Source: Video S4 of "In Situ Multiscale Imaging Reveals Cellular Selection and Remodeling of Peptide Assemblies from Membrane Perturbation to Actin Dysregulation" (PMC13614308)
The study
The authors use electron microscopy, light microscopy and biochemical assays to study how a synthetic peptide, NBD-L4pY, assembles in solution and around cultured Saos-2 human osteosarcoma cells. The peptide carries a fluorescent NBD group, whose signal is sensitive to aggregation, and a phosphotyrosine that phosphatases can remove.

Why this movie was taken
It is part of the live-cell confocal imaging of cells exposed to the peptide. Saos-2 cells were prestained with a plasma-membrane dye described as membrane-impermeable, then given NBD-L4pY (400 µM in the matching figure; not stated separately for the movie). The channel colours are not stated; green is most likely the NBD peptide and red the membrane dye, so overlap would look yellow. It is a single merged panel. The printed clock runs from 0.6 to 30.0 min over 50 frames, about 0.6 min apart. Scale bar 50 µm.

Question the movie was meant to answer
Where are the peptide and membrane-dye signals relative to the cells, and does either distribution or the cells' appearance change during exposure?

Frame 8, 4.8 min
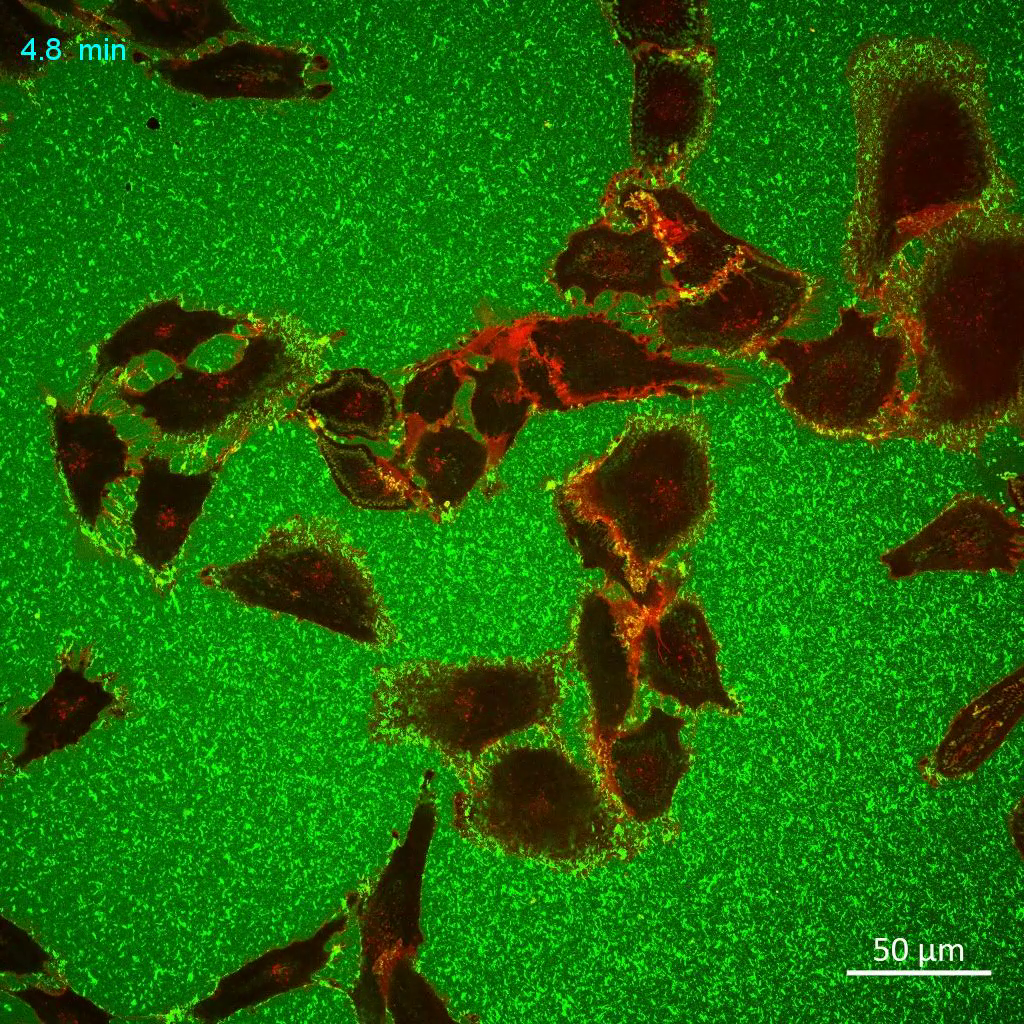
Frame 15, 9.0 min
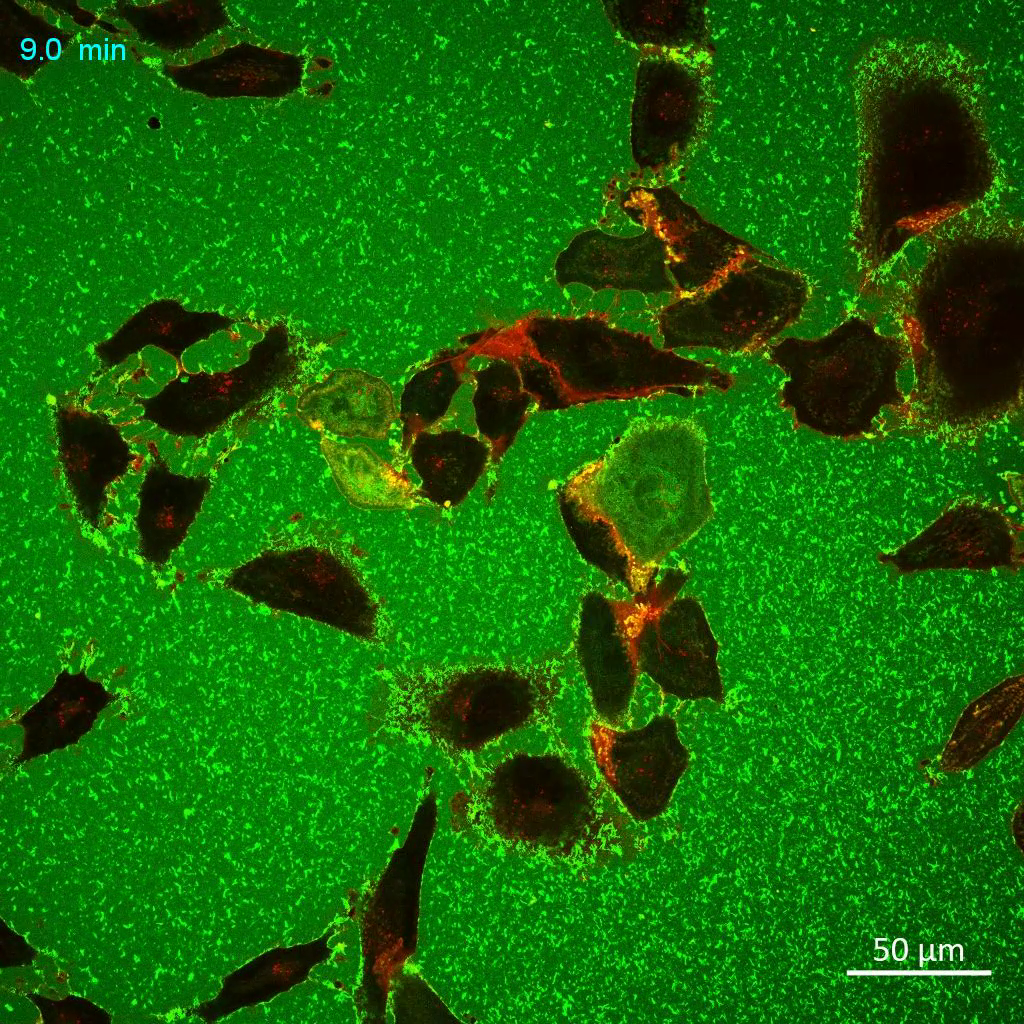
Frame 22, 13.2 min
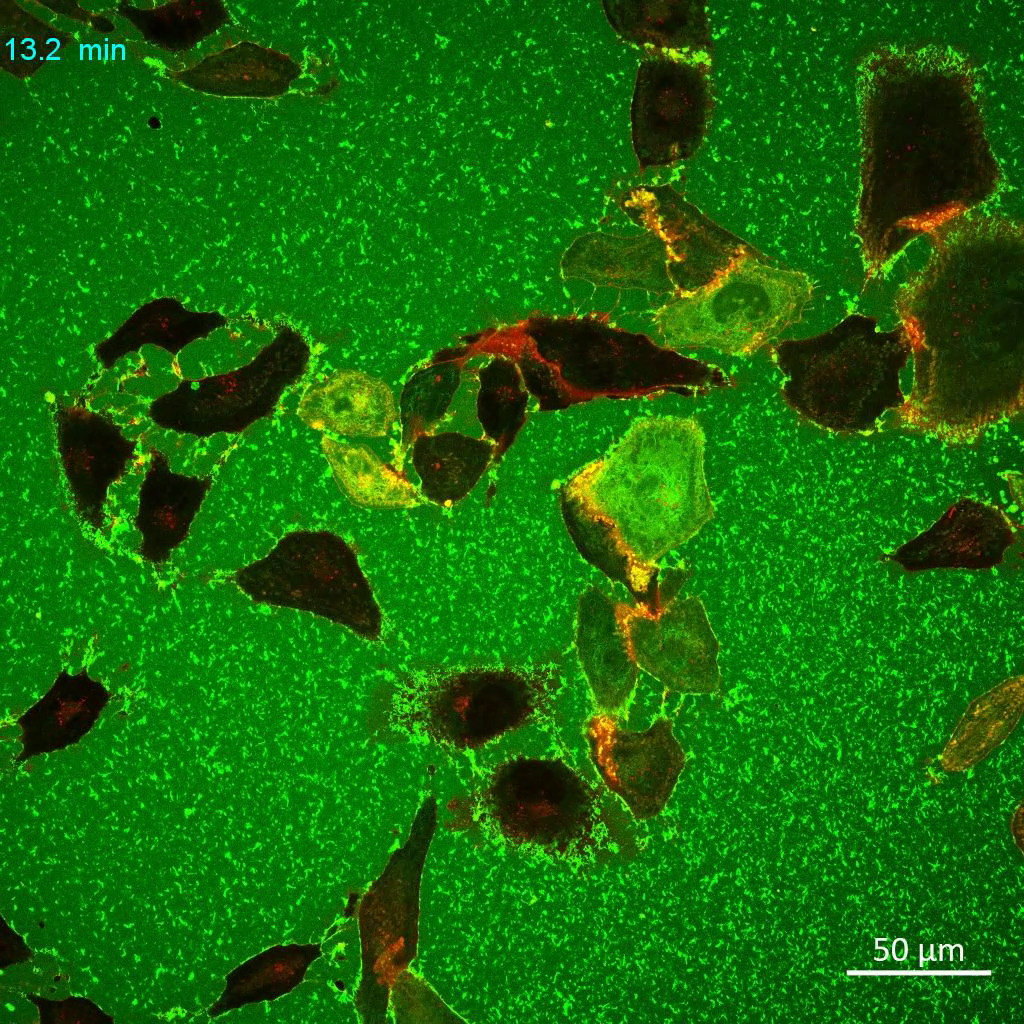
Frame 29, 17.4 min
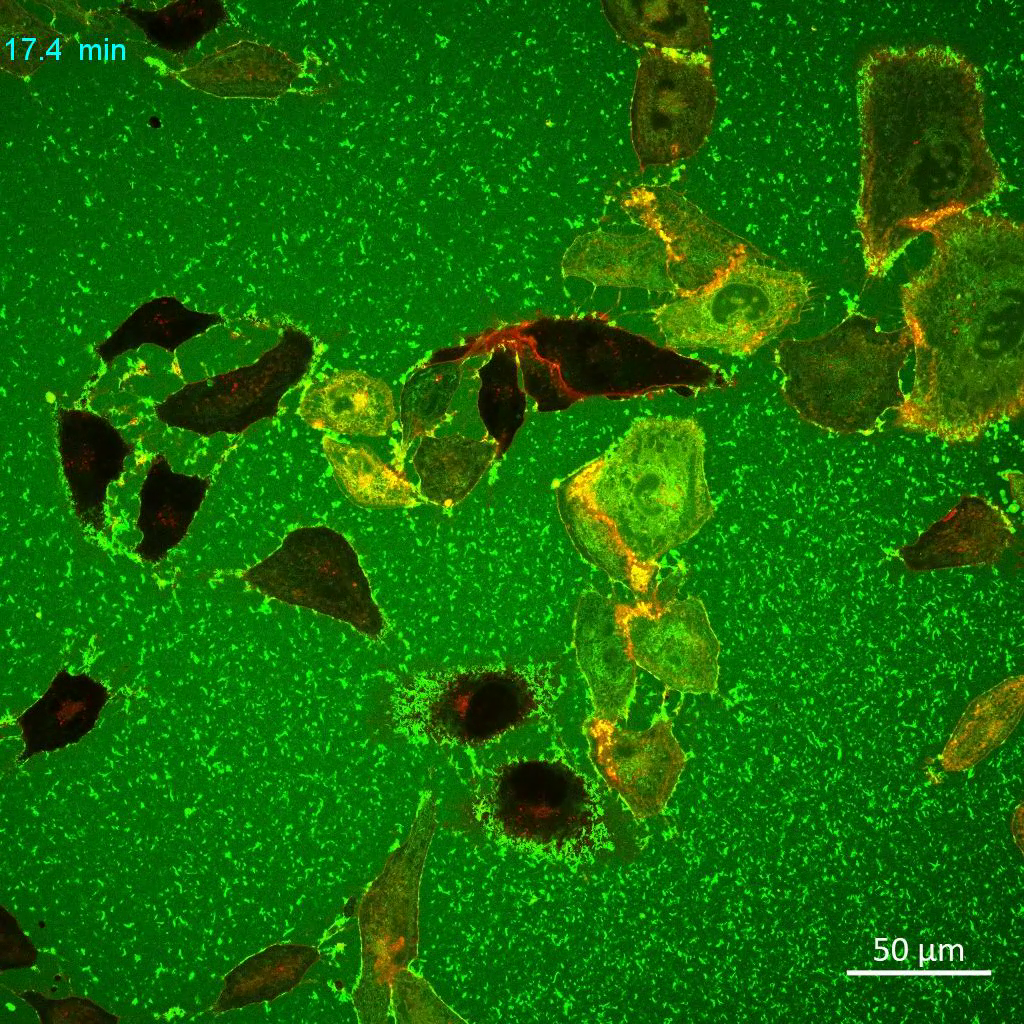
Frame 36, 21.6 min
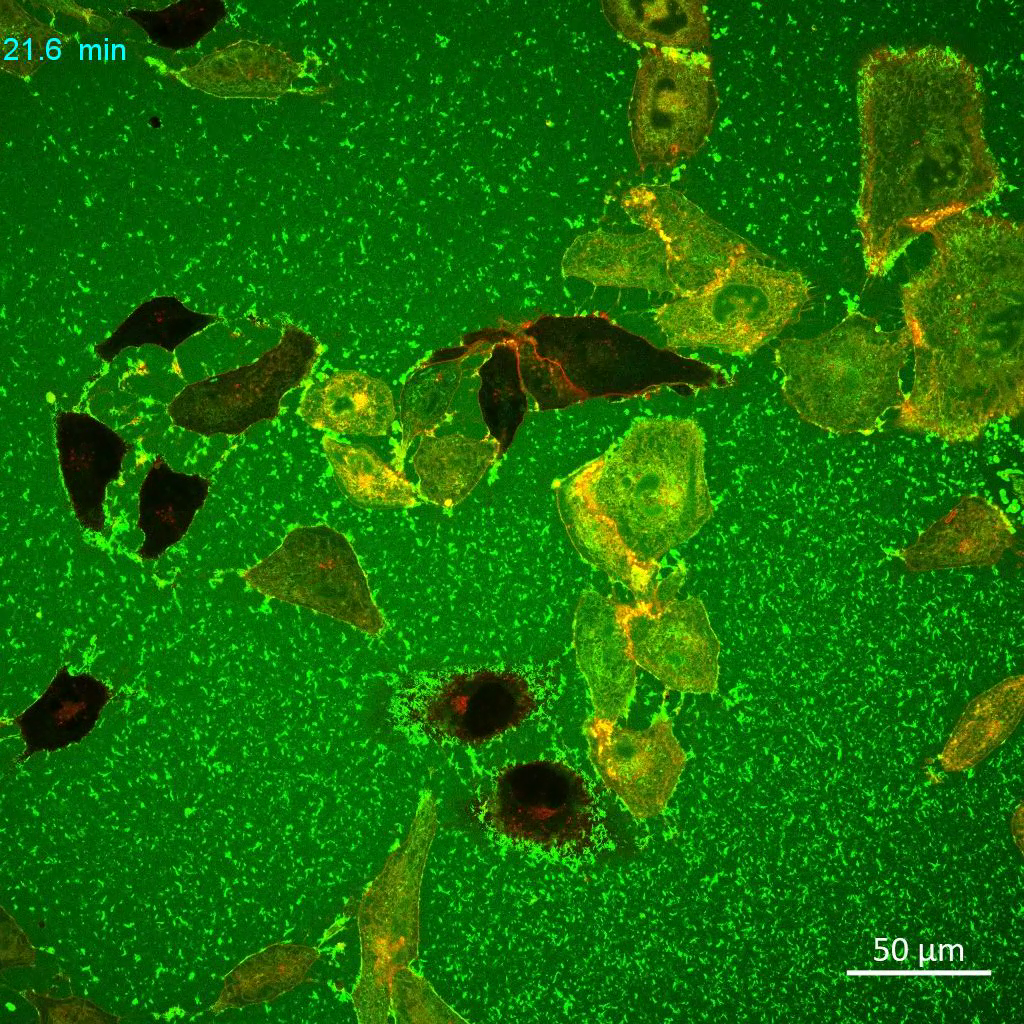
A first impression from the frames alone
Early peptide-dye overlap at contacts, not total surface peptide, seems to go with which cells leak early. Seen: the seams and spots that gain overlapping peptide and dye by about 5-8 min border the small pair, the polygonal cell and the upper cluster, which are among the first to fill. The long seam of the central spindle and wedge stays almost dye-only until about 20 min, and these cells fill among the last. The fringed pair carries a dense peptide mesh with little overlapping dye and stays dark; the ring cells' fibres are also mostly peptide-only, and three of these four cells stay dark. Inference: peptide that merges with the dyed bilayer may be the damaging form, while peptide lying on the glycocalyx, matrix or thin margins may be harmless. Counterexample to explain: the wrapped partner shares the polygonal cell's loaded seam yet fills later. Dye in the bilayer could also reflect how much membrane is folded there.

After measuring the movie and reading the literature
Cells with peptide-loaded contacts tend to fill earlier
In one movie of 32 cancer cells in a self-assembling peptide, cells with a larger area of peptide-loaded, dye-rich contact in the first 5 min tended to fill with peptide sooner, but simple peptide-dye overlap did not forecast this, several cells broke the rule, and the cause is untested.

Saos-2 cells in NBD-L4pY fill one by one. Core signal reached half the medium at 6.6-8.4 min in the small pair and polygonal cell, 10.8-12.6 in the upper cluster, and 23-26 in spindle and wedge; 6 of 32 never did. The first reader's order is right.

The causal claim needs a permeability dye, z-stacks and a second membrane-dye field. None exists here, so what follows is association in one field.

The named seams behave as described. By 4.8 min the polygonal seam rose from 0.33 to 0.49 of medium and the small pair's from 0.46 to 0.66, while the spindle's fell from 0.37 to 0.29 (images). Of 11 contact strips, 8 loaded before the earlier neighbour's core began to fill, 1 tied and 2 loaded after, the spindle/wedge strip among them.

As a rule for 32 cells, the area of loaded contact tracks early filling (rho -0.69; 12 of 12 settings at -0.52 or stronger) and adds to contact area (partial -0.49). The level of edge peptide does not (+0.20), although its early gain does weakly (-0.37).

Much goes against the reader's wording. Strict overlap (0.01) and channel correlation (+0.19) fail; looser overlap gives about -0.4, but so does dye alone (-0.45). Loading per seam pixel disappears without spindle and wedge at the main threshold (+0.05). Starting contact area already gives -0.57. Cells 7, 11 and 15 load by about 5 min and fill at 14-16; cells 33 and 37 have no measured contact and fill at 11.4 and 13.8. The wrapped partner fills 4.8 min after the polygonal cell. In S5, one of three cells beside early patches fills early.

A beaded band just inside the edge precedes filling in the small pair, and the paper calls such a rim intracellular. It tracks filling overall (-0.56) but poorly among the 26 fillers (-0.25), so it is no better a clock.

The paper reports early peptide, membrane-dye loss and dye entry, not this comparison; Fig. S8 prints uneven filling. Fig. 4C could not be viewed. Nearest known work shows that anchored phosphatase makes peptide fibres permeabilise vesicles, while preformed fibres do not.

Verdict: seam differences are seen; a moderate contact-area association is measured in one field; bilayer merger as the damaging form, and harmless matrix-bound peptide, are untested.

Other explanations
R1. Peptide merged with the dyed bilayer is the damaging form (first reader), about 15%. For: 8 of 11 strips load before the earlier neighbour's core; loaded px survives control for seam area; two looser overlap measures about -0.4. Against: strict overlap and Pearson fail; loading intensity vanishes without spindle/wedge at red>85; partners of one loaded seam fill 4.8 min apart here and about 10-21 min apart in S5. Confocal overlap cannot show merger.

R2. Contact geometry: folded or stacked membrane carries more dye and traps peptide, about 25%. For: seam area in frames 1-2, before most loading, gives -0.57, and contact -0.46. All six never-fillers have 224 seam px or fewer. Against: the spindle has the largest seam (6149 px) and fills among the last; seam area adds nothing once loading is known (+0.08).

R3. Surface phosphatase (ALPL) differences as sole cause, about 10%; compatible with the best explanation. For: the paper says ALPL inhibition abolishes accumulation; anchored phosphatase makes fibres permeabilise vesicles. Against: in Fig. S15 peptide is bright on some contact edges while ALPL is brighter elsewhere. Unmeasured live.

R4. Focus, display or segmentation artefact, under 5% for the seam difference: polygonal and spindle seams diverge in the same frames and drift is small. Thresholds do change the weaker statistics.

Harmless glycocalyx/matrix peptide: untested. Both fringed cells and 3 of 4 ring cells fail to fill, but so does isolated cell 32, with no seam.

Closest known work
Nearest: PMC13013439 (opened at keyword passages). Phosphatase anchored on vesicles makes peptide fibres that gather in patches and permeabilise the membrane; preformed fibres without enzyme do nothing. Same: membrane-attached versus merely present assemblies differ in effect. Left as new: living cells, contacts, and per-cell timing in one field.

PMC7305196 (opened at keyword passages): MLKL hotspots at intercellular junctions accompany lysis and speed death of neighbours. Same: a membrane-damaging assembly at junctions. Differs: endogenous protein delivered from inside.

PMC13067268 (opened at keyword passages): related phosphopeptide on Saos-2 with a membrane dye; no contact or cell-timing analysis in the passage returned.

PMC13614308 (source, opened).

PMC3795653 (not opened; abstract only): lipid co-aggregation with alpha-synuclein fibrils, a precedent for R1.

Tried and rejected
As predictors: strict overlap fraction, Pearson, green on dye (no relation or wrong sign); mean gain per seam pixel (not robust); cell area (+0.06); level of total and bright edge peptide (none, though its gain is -0.37); inner band (weak among the 26 fillers). As artefacts: drift and saturation. Frames 6 and 13 excluded. S6 and the cryo-ET videos not opened: the text describes no membrane-dye time course in them.

